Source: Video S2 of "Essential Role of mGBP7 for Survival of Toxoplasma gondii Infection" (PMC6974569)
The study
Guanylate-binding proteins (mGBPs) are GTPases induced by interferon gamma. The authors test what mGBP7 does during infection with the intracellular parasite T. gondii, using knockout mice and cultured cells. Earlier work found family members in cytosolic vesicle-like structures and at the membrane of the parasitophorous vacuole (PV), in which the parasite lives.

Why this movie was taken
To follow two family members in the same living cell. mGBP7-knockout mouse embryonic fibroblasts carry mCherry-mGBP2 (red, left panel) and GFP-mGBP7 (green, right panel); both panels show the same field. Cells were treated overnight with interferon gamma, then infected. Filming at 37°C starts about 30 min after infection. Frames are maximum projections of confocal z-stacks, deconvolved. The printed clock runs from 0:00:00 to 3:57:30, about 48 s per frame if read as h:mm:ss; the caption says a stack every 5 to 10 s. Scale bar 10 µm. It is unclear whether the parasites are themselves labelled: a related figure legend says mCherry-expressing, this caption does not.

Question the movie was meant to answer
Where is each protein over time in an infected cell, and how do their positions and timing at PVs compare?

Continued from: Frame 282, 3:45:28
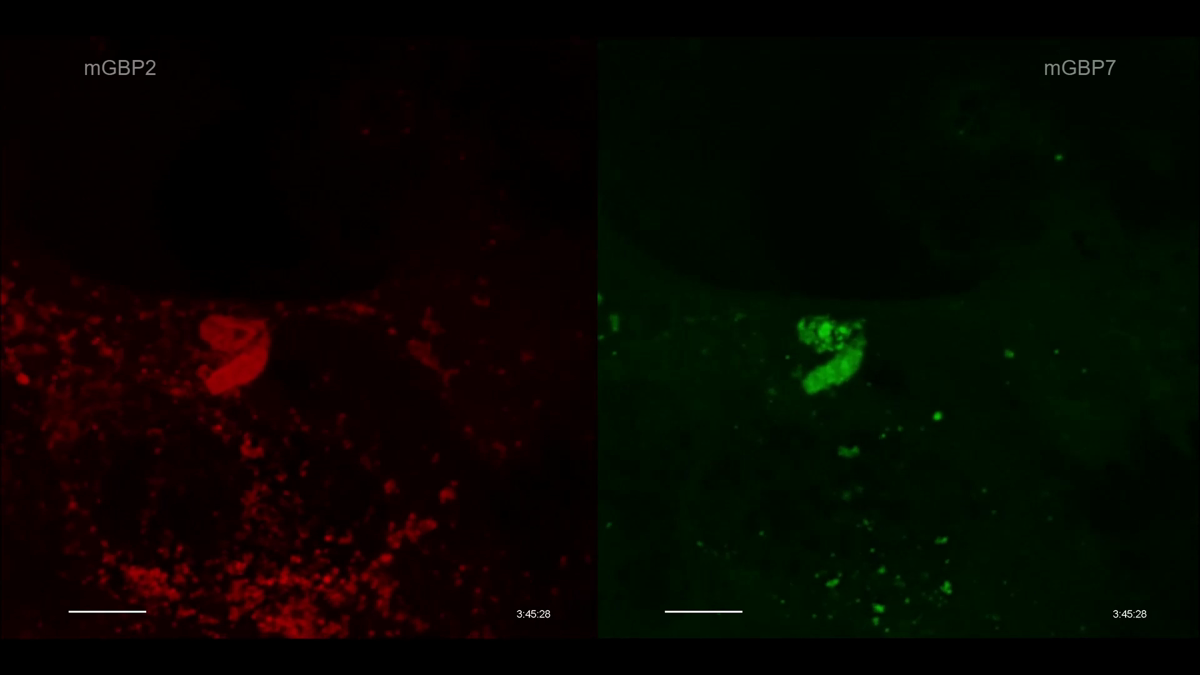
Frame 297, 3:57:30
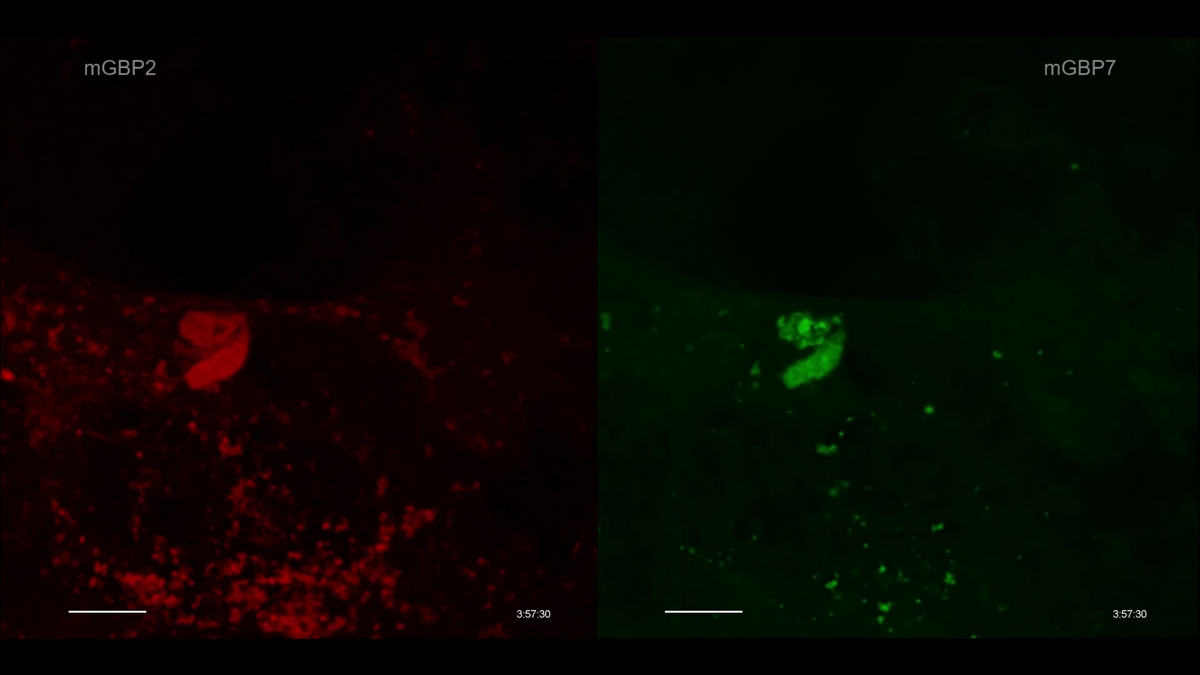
The small loop separates from the solid target. A gap opens by about 3:47 and reaches roughly 3 µm by the end, with a distinct mGBP7 patch travelling with the mGBP2. Having risen from the flank and then left it, the loop is probably a released bud or detached piece of coated membrane; emergence from beneath the target remains possible.

Both targets end the recording carrying both proteins. The former hollow vacuole is smaller than at its fullest; mGBP2 covers it except for one small pocket, and mGBP7 covers nearly all of it in uneven clumps. So there mGBP2 formed a shell, mGBP7 lined the rim, mGBP2 filled the lumen within minutes, and mGBP7 then spread over the interior for about another hour before levelling off. Its mGBP2 has declined since the filling by nearly half, more than at the solid target, so some coat has probably left. The solid target had both proteins from the start, so its order of arrival remains unknown.

The targets and the paired cluster drift about 2.5 µm together, while the compact mGBP7 body moves about 1.5 µm and dims slightly. Its earlier approach was therefore probably uneven cytoplasmic flow, not delivery, and it seeded no new coat.

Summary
Interferon gamma primes fibroblasts to make mGBPs, GTPases that can gather on the *Toxoplasma* vacuole. From 0:00, one cell holds two apparent targets. At the hollow one, presumably a PV, mGBP2 already forms a shell while mGBP7 makes a few spots at one end. Between about 0:40 and 0:54 more mGBP2 joins the shell, mGBP7 spreads around it and the vacuole rounds up. mGBP2 then fills the dark lumen within about two minutes (0:55 to 0:57), and the dark lumen never returns. From about 1:14 mGBP7 accumulates again, spreads over the interior and levels off near 2:10 at almost ten times its 0:46 amount. This fits breach of the vacuole and entry of both proteins, but projection cannot exclude coat over its top and bottom. The solid target carries both proteins throughout and releases a small coated loop after 3:31. Elsewhere in this cell, mGBP2 occupies many vesicle-like puncta, while mGBP7 is mostly diffuse.

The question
Partly answered. At the hollow vacuole the order is mGBP2 shell, mGBP7 rim, mGBP2 filling, then mGBP7 over the interior (0:00:00, 0:45:44, 1:03:23, 1:45:07, 2:09:59). The two end on the same body, mGBP7 in coarser clumps. Only one vacuole shows this, and mGBP2's first arrival precedes filming. The solid target has both at 0:00:00, so its order was missed. Without parasite, vacuole-membrane or cytosol markers, entry is probable, not proven. The printed clock is used: the companion movies' clocks also give longer intervals than their captions. Sizes rely on the printed bar, by which the large oval would be about 47 µm long, large for a fibroblast nucleus, so absolute distances may be overestimated. The movie cannot show whether mGBP7 needs mGBP2, or kills parasites.

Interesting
1. The hollow vacuole rounds up, fills with mGBP2, then gains mGBP7 throughout. Rounding, rupture and mGBP2 reaching the parasite have been filmed before (PMC4786432), and in the companion movie S1 mGBP7 beads around a labelled parasite become a solid body in under 20 minutes. In movie S3, mGBP7 and mGBP3 instead line a vacuole together and evenly and leave a lumen, so outcomes differ. The sequence is fairly sure, entry less so. Add PV-membrane, cytosol and parasite-surface markers with full-depth stacks, and film mGBP2-deficient cells.

2. The targets converge: their centres are about 13 µm apart at 0:45:44, 9 µm at 1:25:03 and 5 µm at 2:35:40, then stay close. Cytoskeletal gathering or cell reshaping could cause this. The approach is fairly sure, the cause unknown. Track vacuoles in 3D with labelled microtubules and centrosome, with and without nocodazole.

3. A compartment over the large nucleus-like oval gathers mGBP2 and mGBP7 almost together from about 0:51, becomes an angular meshed body, then loses mGBP7 and fragments between 2:04 and 3:02. The proteins may recognise some damaged or remodelling host membranes. The sequence is fairly sure, its identity is not. Add PV, ER, lysosome and damage markers (galectin), and film uninfected primed cells.

